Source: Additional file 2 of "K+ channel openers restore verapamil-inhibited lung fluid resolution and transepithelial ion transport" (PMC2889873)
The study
The authors study how calcium channel blockers, mainly verapamil, affect sodium and fluid transport across lung epithelium, and whether drugs that open potassium channels change that effect. They use mice, frog oocytes and H441 cells, a human bronchoalveolar epithelial cell line.

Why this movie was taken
It is the control recording, without verapamil, for comparison with a verapamil-incubated recording. H441 cells grown on chambered coverglass for 48 h were loaded for 1 h with Fluo 4 AM (green), a dye whose fluorescence reports intracellular calcium. A confluent field was chosen. Live confocal imaging, 488 nm excitation, 20x/0.8 objective, single panel. The Methods state one image every 4 s for 6 min 40 s, with 15 nM ionomycin, a calcium ionophore, added after 2 min of imaging. The file has 150 frames, so how frames map to real time is unsure. No clock or scale bar is visible in the supplied frames.

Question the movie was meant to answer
How does the intracellular calcium signal in untreated H441 cells behave before and after ionomycin is added, and over what time?

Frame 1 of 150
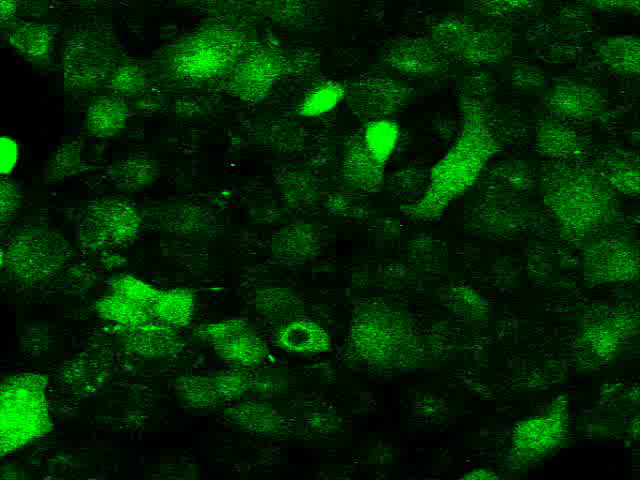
These H441 airway epithelial cells appear to be at rest, holding cytosolic calcium low. In epithelial cells generally, resting calcium is near 100 nM against roughly millimolar outside, because plasma membrane pumps export it and SERCA pumps load it into the endoplasmic reticulum. Calcium channels and store release let it back in, and the resulting signal can influence the sodium transport that drives fluid absorption.

Ionomycin will carry calcium across membranes down its gradient. At a dose as low as 15 nM it probably acts largely by leaking the stores, with store-operated entry possibly following. The control therefore tests how high calcium rises and how well untreated cells clear it.

Most cells in the sheet show weak, diffuse Fluo-4 fluorescence, as expected before stimulation. A minority are much brighter, including several small, compact cells near saturation. These may have high calcium because they are stressed or dying, but Fluo-4 is a single-wavelength dye, so heavier loading or a thicker, rounded cell would look the same. One cell has a dark round centre inside a bright rim, perhaps a vacuole or a nucleus that excludes dye. Each cell's later change relative to its own baseline will thus be more informative than brightness now.

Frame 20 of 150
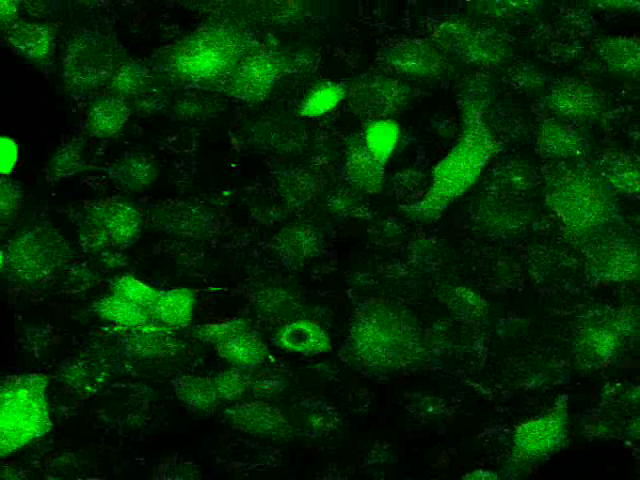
The H441 sheet is holding its calcium steady, with leak into the cytosol apparently balanced by pumping out of the cell and into the stores. Dim and bright cells alike keep essentially their starting Fluo-4 signal. No sustained rise, large brief spike, oscillation or cell-to-cell wave appears; the slight smoothing inside cells looks like compression and noise.

Every third frame of the file repeats the one before, leaving 100 separate images, which at 4 s each give exactly the stated 6 min 40 s. This point is therefore about 50 s in, well before ionomycin, and it is the untreated baseline. Its flatness also argues against substantial bleaching or dye loss at this light dose.

The brightest compact cells stay bright and keep their shape, so they are not in a passing calcium transient, nor visibly lysing and losing dye. Heavier loading, a thicker cell body or chronically raised calcium all remain possible. The ring-shaped cell keeps its dye-poor centre, consistent with a stable internal compartment.

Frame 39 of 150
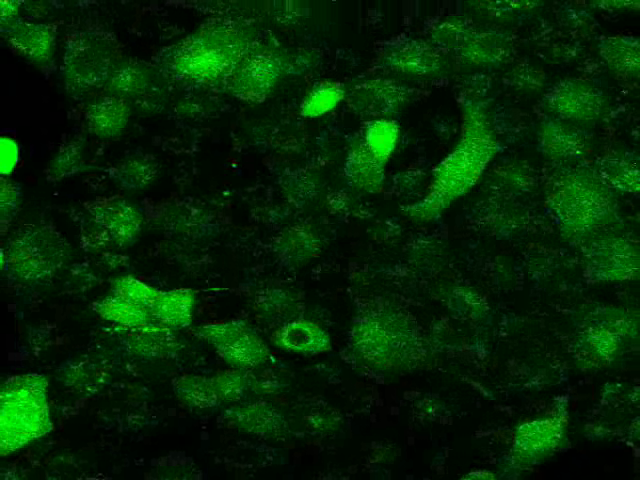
The H441 cells still keep cytosolic calcium at its resting balance. Dim sheet cells, bright compact cells and the ring-shaped cell all hold their Fluo-4 signal to within the flicker between frames. The sheet's average signal has moved by no more than about 1%, no cell shows a sustained whole-body rise, and no wave spreads between neighbours.

At 4 s per separate image this point is about 100 s in, some 20 s before the stated addition, so the cells have not yet met the ionophore and the baseline is simply longer. A calcium balance this even, in cells of very different brightness, suggests that leak and pumping are matched in each cell, whatever its dye load. Near-saturated cells could hide a small rise, so the dimmer cells are the better evidence of rest.

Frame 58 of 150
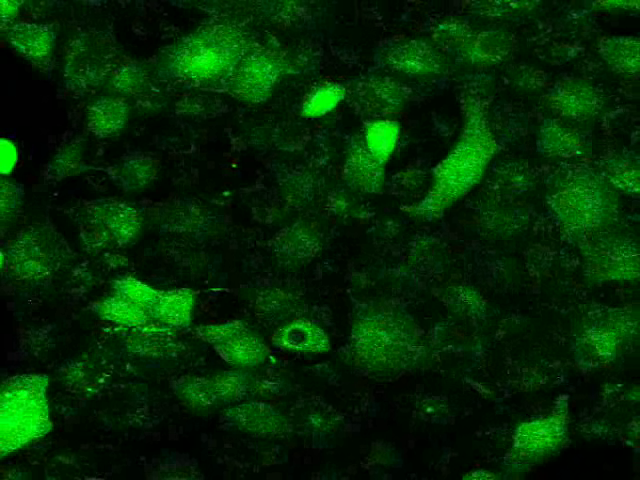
The H441 cells have just begun to accumulate cytosolic calcium, so leak into the cytosol now slightly exceeds clearance. Fluo-4 stays level until about frame 50, then starts to climb near frame 53. By this point the sheet's average is up about 7%, and slightly more than half of the cell area is more than 5% above rest. The large upper cells, the big cell beside the ring-shaped cell and many dim sheet cells are each about 7 to 10% up, well beyond their baseline flicker; the ring-shaped cell and the speckled cell are barely changed.

The climb begins roughly 15 s after the stated addition at 2 min, and this point is about 30 s after it, so the start is probably the ionomycin response. A start this prompt needs only mixing and partition into the membranes. The small size suggests a slow leak at 15 nM, with SERCA and plasma membrane pumps still removing most of what enters. Cells in separate parts of the sheet start together, with no front passing from neighbour to neighbour. Stable bright puncta in the speckled cell are probably dye trapped in organelles, not calcium sparks.

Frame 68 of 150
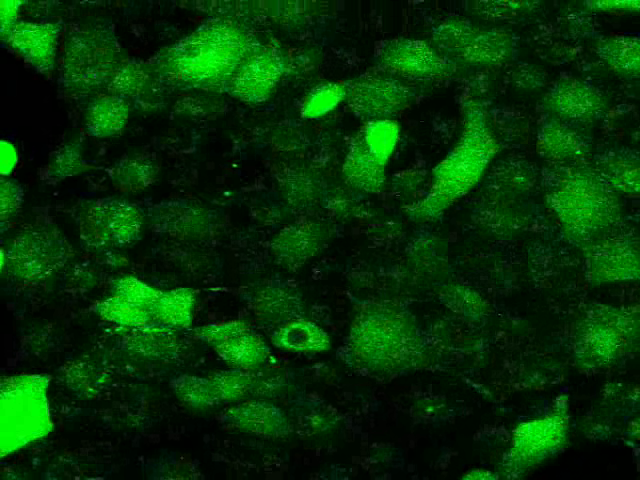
The H441 cells raise cytosolic calcium faster now, so the ionophore leak is outrunning the pumps across the whole sheet. Over these ten frames, about 30 s, the average Fluo-4 signal goes from roughly 7% to nearly 30% above rest, and almost all of the cell area is clearly brighter. The large upper cells, the bright cell at the lower edge and many dim sheet cells gain about 25 to 45%; the elongated cell, the bright neighbours and the ring-shaped cell gain about 15%. Cell-free gaps stay dark, so this is not a general gain in detection. Cells across the field climb over the same frames with no travelling front, which fits a drug reaching each cell from the medium better than a signal passed between neighbours.

This point is close to 1 min after the stated addition. At low doses ionomycin is known to mobilise calcium preferentially from intracellular stores [PMC12133337], so store release probably leads, perhaps with some entry from outside; Fluo-4 cannot tell these apart. Some outlines look slightly crisper, so a small focus shift could contribute. The near-saturated compact cells can show little further rise.

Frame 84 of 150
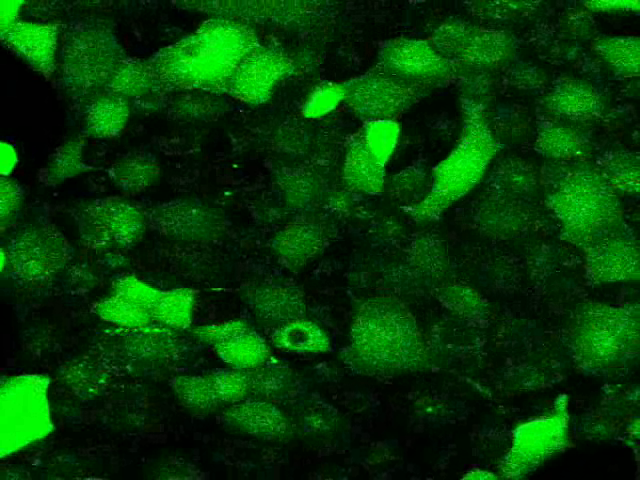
The H441 cells keep accumulating cytosolic calcium, so leak still exceeds clearance about 100 s after the stated addition, but the climb is slowing. The average Fluo-4 signal reaches about 50% above rest, and it rises about half as fast in the last five frames as in the ten before. Pumps speeding up as calcium rises, emptying stores, or both would give this bend. The large upper cells and many dim sheet cells are now about 45 to 65% above rest, and the cell tucked under the bright compact cell is about 75% up. The ring-shaped and speckled cells gain only about 25%. No cell body yet falls back toward its baseline.

The added signal is diffuse and fills whole cell bodies, partly burying the puncta of the speckled cell, as expected if free calcium is rising throughout the cytosol. In the dim cell beside it, a compact spot now stands out from the body; it could be a dye-rich organelle or a fragment lying on the cell. The isolated bright specks and cell-free gaps change little, which argues against a general gain in detection, though a small focus shift could still sharpen some outlines. A sustained ramp suits a low ionophore dose better than one abrupt store discharge.

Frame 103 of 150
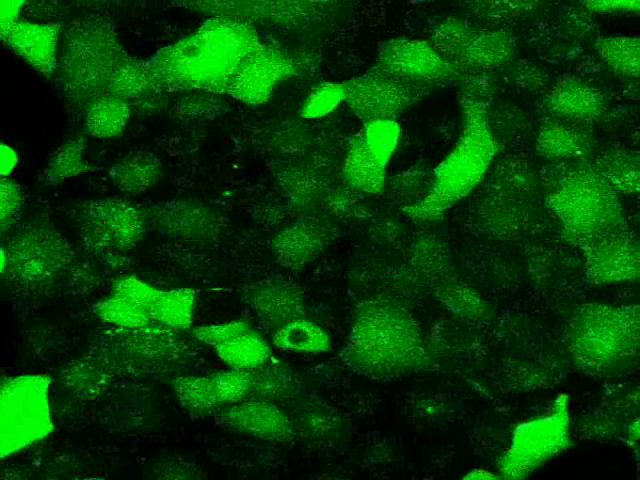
The H441 cells complete their calcium rise during these frames and settle on a raised level, with clearance now nearly matching the leak. The average Fluo-4 signal still climbs, from about 50% to nearly 60% above rest, but almost all of that comes by about frame 98. The settled level is reached roughly 2 to 2.5 min after the stated addition. Most cells gain a little more, including the ring-shaped cell, the elongated cell, the large upper cells and the big cell beside the ring-shaped cell. No cell body clearly falls back toward its baseline, and none oscillates.

Finite stores emptied by ionophore would usually give a transient that pumps then clear, so a level that holds suggests continuing entry from the medium, through ionomycin, store-operated channels or both. That is inference, since no calcium-free or channel-blocked condition is shown here. Dye saturation cannot explain the levelling in the dim cells. Most outlines and the ring-shaped cell's dye-poor centre persist, so most cells tolerate this load without rounding or dye loss. The compact cell at the field's edge is an exception: its free border has been drawing back since about the time the rise began.

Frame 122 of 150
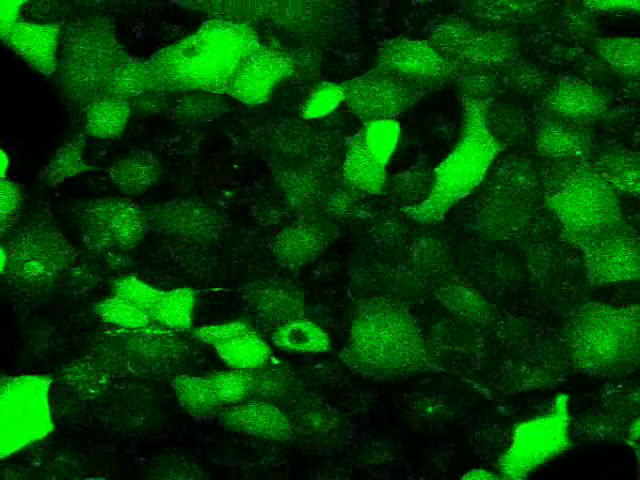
The H441 sheet keeps its average cytosolic calcium flat, so entry and clearance stay nearly balanced about 3.3 min after the stated addition. The sheet's mean Fluo-4 signal does not change over these frames, and no cell oscillates. Sustained entry, not a single store discharge, remains the better guess.

Under the flat average, cells start to differ. The big cell beside the ring-shaped cell, its dim neighbour and some very dim sheet cells slip back slightly. The cell under the bright compact cell, the bright group and some lower cells still creep upward. Pumps may be gaining in the first set and leak in the second, but the differences are small and a slow focus shift could produce some of them.

The bright compact cell at the field's edge retreats quickly now, losing more than half of its remaining visible area while its neighbours barely move, so this is not stage drift. It may be retracting, rounding or leaving focus; calcium-driven contraction is only one possibility.

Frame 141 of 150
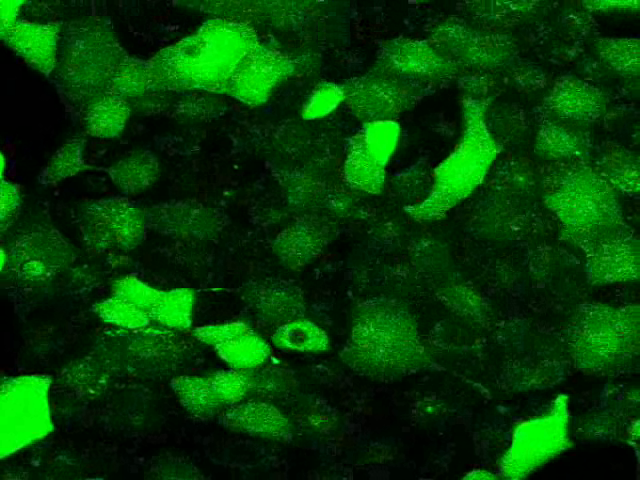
The H441 sheet still holds cytosolic calcium well above rest about 4.2 min after the stated addition, but part of it has begun a slow recovery. The average Fluo-4 signal gives back about 4% of its rise over these frames. The decline is clearest in weaker cells: the big cell beside the ring-shaped cell falls from about 48% to 39% above rest, and several dim sheet cells slip by similar amounts. The elongated cell, the bright group and the cell under the compact cell hold or still edge upward, so uniform bleaching does not explain the difference. No cell oscillates.

Pumps may be overtaking the leak first where less dye or less calcium has accumulated, but a focus shift that favours some cells would look similar. Recovery this slow still points to continuing entry, since pumps alone would probably have lowered a one-time store release by now; ionomycin could also keep the stores from refilling.

The compact cell at the field's edge has nearly left view while its neighbours keep their shape, so the retreat is local and its link to calcium remains unproven.

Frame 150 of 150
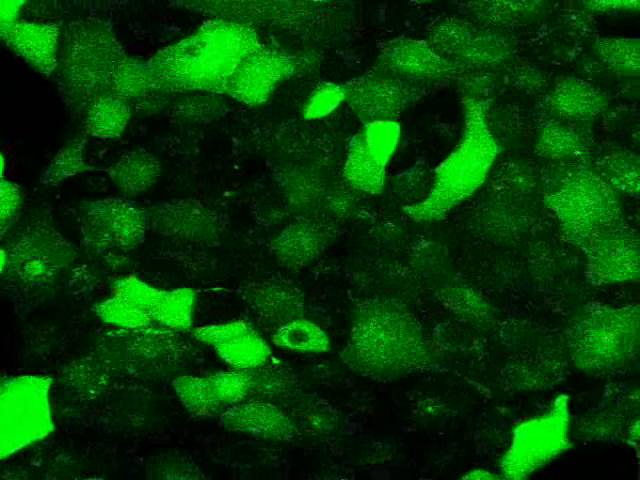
The H441 sheet ends the recording with cytosolic calcium still well raised, about 4.6 min after the stated addition, but with a partial recovery under way. The average Fluo-4 signal has given back about 8% of its rise. The big cell beside the ring-shaped cell and some dim cells have lost roughly a fifth to a third of theirs. The elongated cell, the bright group and the cell under the compact cell remain at their highest levels. No cell oscillates, and there is no widespread dye loss or rounding.

Across the movie, these cells show a flat baseline to about frame 50, a shared rise over the next 2 min, then a raised level that holds for about 1 min and slips slowly for the last minute or so. Ionomycin leak, probably with continued entry from the medium, plausibly holds calcium near this balance with the pumps. Verapamil could lower such a level if voltage-gated channels contribute, but this recording alone cannot show that they do.

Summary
H441 cells keep cytosolic calcium low by pumping it out of the cell and into the endoplasmic reticulum. Ionomycin adds a leak across these membranes, so the signal reflects the balance between leak and clearance. Every third frame of the file is a repeat, leaving 100 separate images; at 4 s each they span exactly the stated 6 min 40 s. Fluo-4 stayed flat to about frame 50. It began to rise near frame 53 (2.3 min), roughly 15 s after the stated addition, and was half way at about frame 69 (3.0 min). It passed 90% at about frame 90 and levelled near frame 98 (about 4.3 min) at nearly 60% above rest, averaged over the sheet. That level held to about frame 122 (5.3 min), then slipped, giving back about 8% of the rise by frame 150 (6.6 min). No travelling wave or oscillation appeared. Ionomycin probably released stored calcium, and continued entry may have sustained the level, but Fluo-4 cannot identify the source. A small focus shift may have added to the apparent changes.

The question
The movie largely answers this. Untreated cells, as labelled, show a flat baseline (frames 1 to about 50), a gradual shared rise lasting about 2 min (about 50 to 98), and a raised level with a slow, partial decline at the end. Frames 39 and 103 show the contrast best, and frame 150 shows the persistence. The addition itself is not marked, so the exact delay is unknown. Saturated cells and uncalibrated dye prevent measurement of calcium concentration, and the recording ends long before full recovery.

This recording alone says nothing about verapamil. The paper's other available movie is a similar H441-like dye recording, though its catalogue caption describes a different experiment. It starts to brighten at the same point, but rises about threefold within some 10 s and then gives back over 40% of the rise. Its treatment could not be confirmed. If it is the verapamil recording, the control response would be the smaller and slower one, so the assignment of the two movies should be checked before they are compared.

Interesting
1. Neighbouring cells respond unequally but start together. Half-rise times mostly fall within about 30 s of each other, with little relation to position. The cell under the bright compact cell doubles its signal and many dim cells gain 50 to 90%, but the ring-shaped cell gains about a third and the speckled cell a quarter. Late on, weaker cells decline and brighter ones do not. Stores, entry or pump capacity may differ, or only dye loading, saturation and focus. Confidence is high for the difference, low for its cause. Ratiometric dye with calcium-free medium and later calcium re-addition would test this.

2. A compact cell at the field's edge retreats from about the time calcium starts to rise, fastest after frame 103, and has almost left view by the end while its neighbours barely move. Calcium-driven contraction may be pulling it away, but rounding or focus could do the same. Confidence is high that it retreats, low for a link to calcium. Z-stacks with a membrane marker, vehicle control and myosin inhibition would test this.

3. A compact spot within a dim cell beside the speckled cell stands out from about frame 77 and roughly doubles in signal by the end. The surrounding body rises less, by about half at most, and partly falls back. It could be local calcium, a dye-rich organelle or an overlying cell fragment. Confidence is high that it brightens, low for its identity. Nuclear and organelle markers, plus targeted calcium sensors, would test this.

